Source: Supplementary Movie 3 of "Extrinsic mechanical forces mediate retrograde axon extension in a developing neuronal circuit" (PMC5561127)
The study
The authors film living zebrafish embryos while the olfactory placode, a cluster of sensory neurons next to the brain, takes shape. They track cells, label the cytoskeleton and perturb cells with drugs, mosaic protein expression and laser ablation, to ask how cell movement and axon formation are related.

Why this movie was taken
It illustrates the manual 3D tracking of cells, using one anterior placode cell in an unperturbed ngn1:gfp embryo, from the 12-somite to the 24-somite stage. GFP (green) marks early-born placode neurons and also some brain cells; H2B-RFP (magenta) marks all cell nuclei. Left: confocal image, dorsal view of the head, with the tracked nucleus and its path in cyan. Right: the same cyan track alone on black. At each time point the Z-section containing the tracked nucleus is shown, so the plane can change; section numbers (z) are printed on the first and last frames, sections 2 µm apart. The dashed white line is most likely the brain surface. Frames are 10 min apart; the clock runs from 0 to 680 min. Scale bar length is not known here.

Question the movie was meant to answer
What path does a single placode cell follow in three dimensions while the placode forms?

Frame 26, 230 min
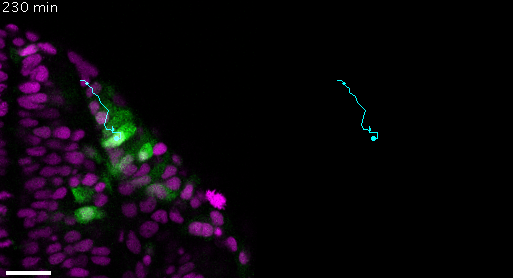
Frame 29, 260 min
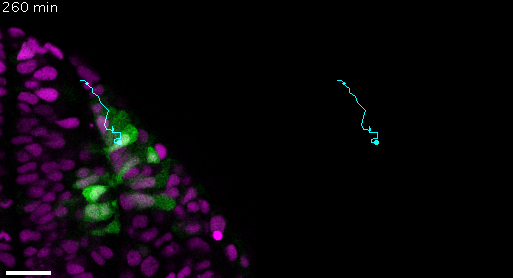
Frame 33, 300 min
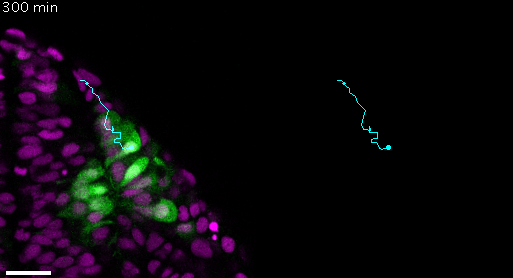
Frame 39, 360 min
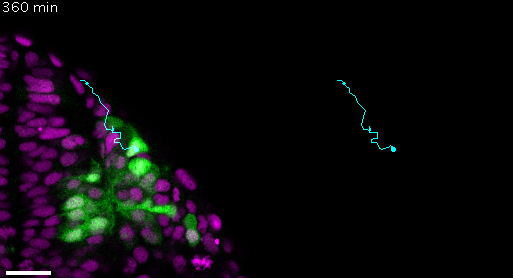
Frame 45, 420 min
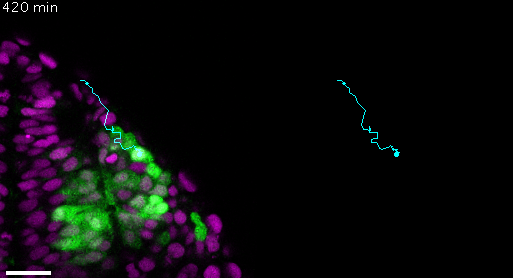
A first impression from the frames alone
A GFP-positive precursor in or just after mitosis lines up with a long process reaching the brain-edge hub. Seen: the cell is round with a dense chromatin plate at 330 min. At 350 min a compact GFP-rich soma in the same place is aligned with a thin, straight GFP thread running to the hub. Established: neuroepithelial and radial glial cells can keep a basal process through division, whereas neurons with axons are normally postmitotic. Inference: a placodal precursor may keep a brain-directed process through mitosis, which one daughter could inherit as a ready-made axon track. Alternatively a daughter extends very quickly, or the thread belongs to a neighbour. If real, part of the early wiring could precede the final division.

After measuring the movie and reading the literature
Nose precursor has brain-directed tail around its division
In one zebrafish nose precursor cell, a thin tail pointing to the brain was seen just before division and again within 10 minutes of the chromosomes separating, but it could not be followed in the two pictures taken during division, so we do not know whether it lasted or regrew, or which daughter owns it.

The test that matters most came out negative in the section shown: in the two frames taken during division, no continuous thread joins the cell to the brain edge (0 of 2). The rest must be read with that in mind.

The source paper shows that placode neurons hold the brain surface while their bodies move away, drawing out axons, and that placode cells divide meanwhile. The first reader asked whether a cell might divide while attached.

The observation is real for the one cell examined. It is elongated by 260 min, rounds by 300-310 min, has clumped chromosomes at 320 min and is two-lobed with a chromosome plate at 330 min, so that frame is anaphase or early cytokinesis. At 340-350 min a straight thread, about 25 um long, runs from the outer daughter's base to the hub; none of 21 control lines matches it. The reader missed that a thread on nearly the same line exists before division: it stands above all controls at 280-300 min and is weak at 310 min, when 2 of 21 controls match it. At 320 min only a stub remains.

Seen: a process before, and a thread after. Untested: that they are the same structure, which daughter owns it, and whether it becomes an axon. Three readings remain. The process may persist but become thin or leave the plane; the section, chosen for another cell, probably changed between 320 and 330 min. It may retract and regrow. Or the later thread may be a neighbour's, since several bright cells crowd this line from 360 min. I put persistence at about 45%.

Movie 7 gives one more division. The far daughter is round and without a process, while a thin brain-directed process lies under the near daughter, but labelled neighbours overlap. It suits retention and speaks against the outer daughter as sole heir. Four other movies gave no usable case.

The paper plots division itself: Supplementary Fig. 3 maps mitotic cells, shows one dividing green cell and follows nuclear area in 13. No process is marked or resolvable there. Blocking proliferation leaves placode shape normal; axons in that condition were not assessed here.

The nearest known result I opened is in human forebrain, where radial glial fibres fade in mitosis and reappear in one daughter, while neuroepithelial cells retract theirs. What is left as new is a single candidate case in the zebrafish olfactory placode. The authors' full z-stack of 310-350 min could settle it.

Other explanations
(1) Retraction and regrowth within 10-20 min, about 25%. For: not detected at 320 and 330 min (0/2); human neuroepithelial cells retract in 40/40 cases. Against: stub left at 320 min; about 25 um regained on the same line.
(2) The thread belongs to an unrelated neighbour, about 30%. For: many GFP+ processes meet at the hub; several bright somata lie on this line by f39-42; section change likely. Against: same line as the mother's earlier process; joins the outer soma's base in f38; 0/21 control lines match it in f37 or f38.
(3) Ownership variant, compatible with persistence: the distal thread is the inner daughter's, and the proximal part is an intercellular bridge or the outer daughter's taper, about 35%. For: inner GFP lobe at f36, dim gap at f38, bright cell at (147,203) in f39-40. Against: collinear segments.
(4) Noise or display artefact for the f37-38 thread, under 3%.

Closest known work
Nearest: PMC5290330 (opened, passages): human radial glia keep the basal fibre through M phase, it becomes nearly undetectable and reappears in one daughter; neuroepithelial cells retract and regrow (40/40). Same: process seen before, faint in mitosis, seen after. Differs: human forebrain, not a placode axon track. Left as new: only the candidate case in an olfactory placode precursor whose brain-directed process may later become an axon.
PMC5561127 (source, opened): same cells, divisions and processes, reported separately.
PMC5356445 (opened, passages): zebrafish CNS non-apical progenitors, HuC/D+ in mitosis, give neuron pairs; axons are described after division. 
PMC5749950 (opened, passages): zebrafish olfactory neurons backtracked through one mitosis; processes not described in the passages read.
PMC3510051 (abstract only): mutant fly neurons entering mitosis with axons.
Searches found no report in the olfactory placode; searches cover open papers' titles and abstracts only.

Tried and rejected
Continuous thread through mitosis: tested, not found at 320 or 330 min. The 310 min thread is weak, 2 of 21 control lines match it. My first null used GFP-poor rows and was too lenient; the control-line test replaces it. Ownership by one daughter: not resolvable. Further GFP+ mitoses in the main movie by bright chromatin: most hits are the tracked nucleus or bright interphase nuclei; only f35-38 was usable. Movie 4: a soma on a two-tipped shaft resolves into two somata, with no spindle or rounding in the even frames viewed, so overlapping cells are likelier. Movie 5: a round bright cell disappears without clear daughters. Movies 1 and 2: projections too dense. Supp Fig. 3i: one division, no process resolvable, so neither for nor against.

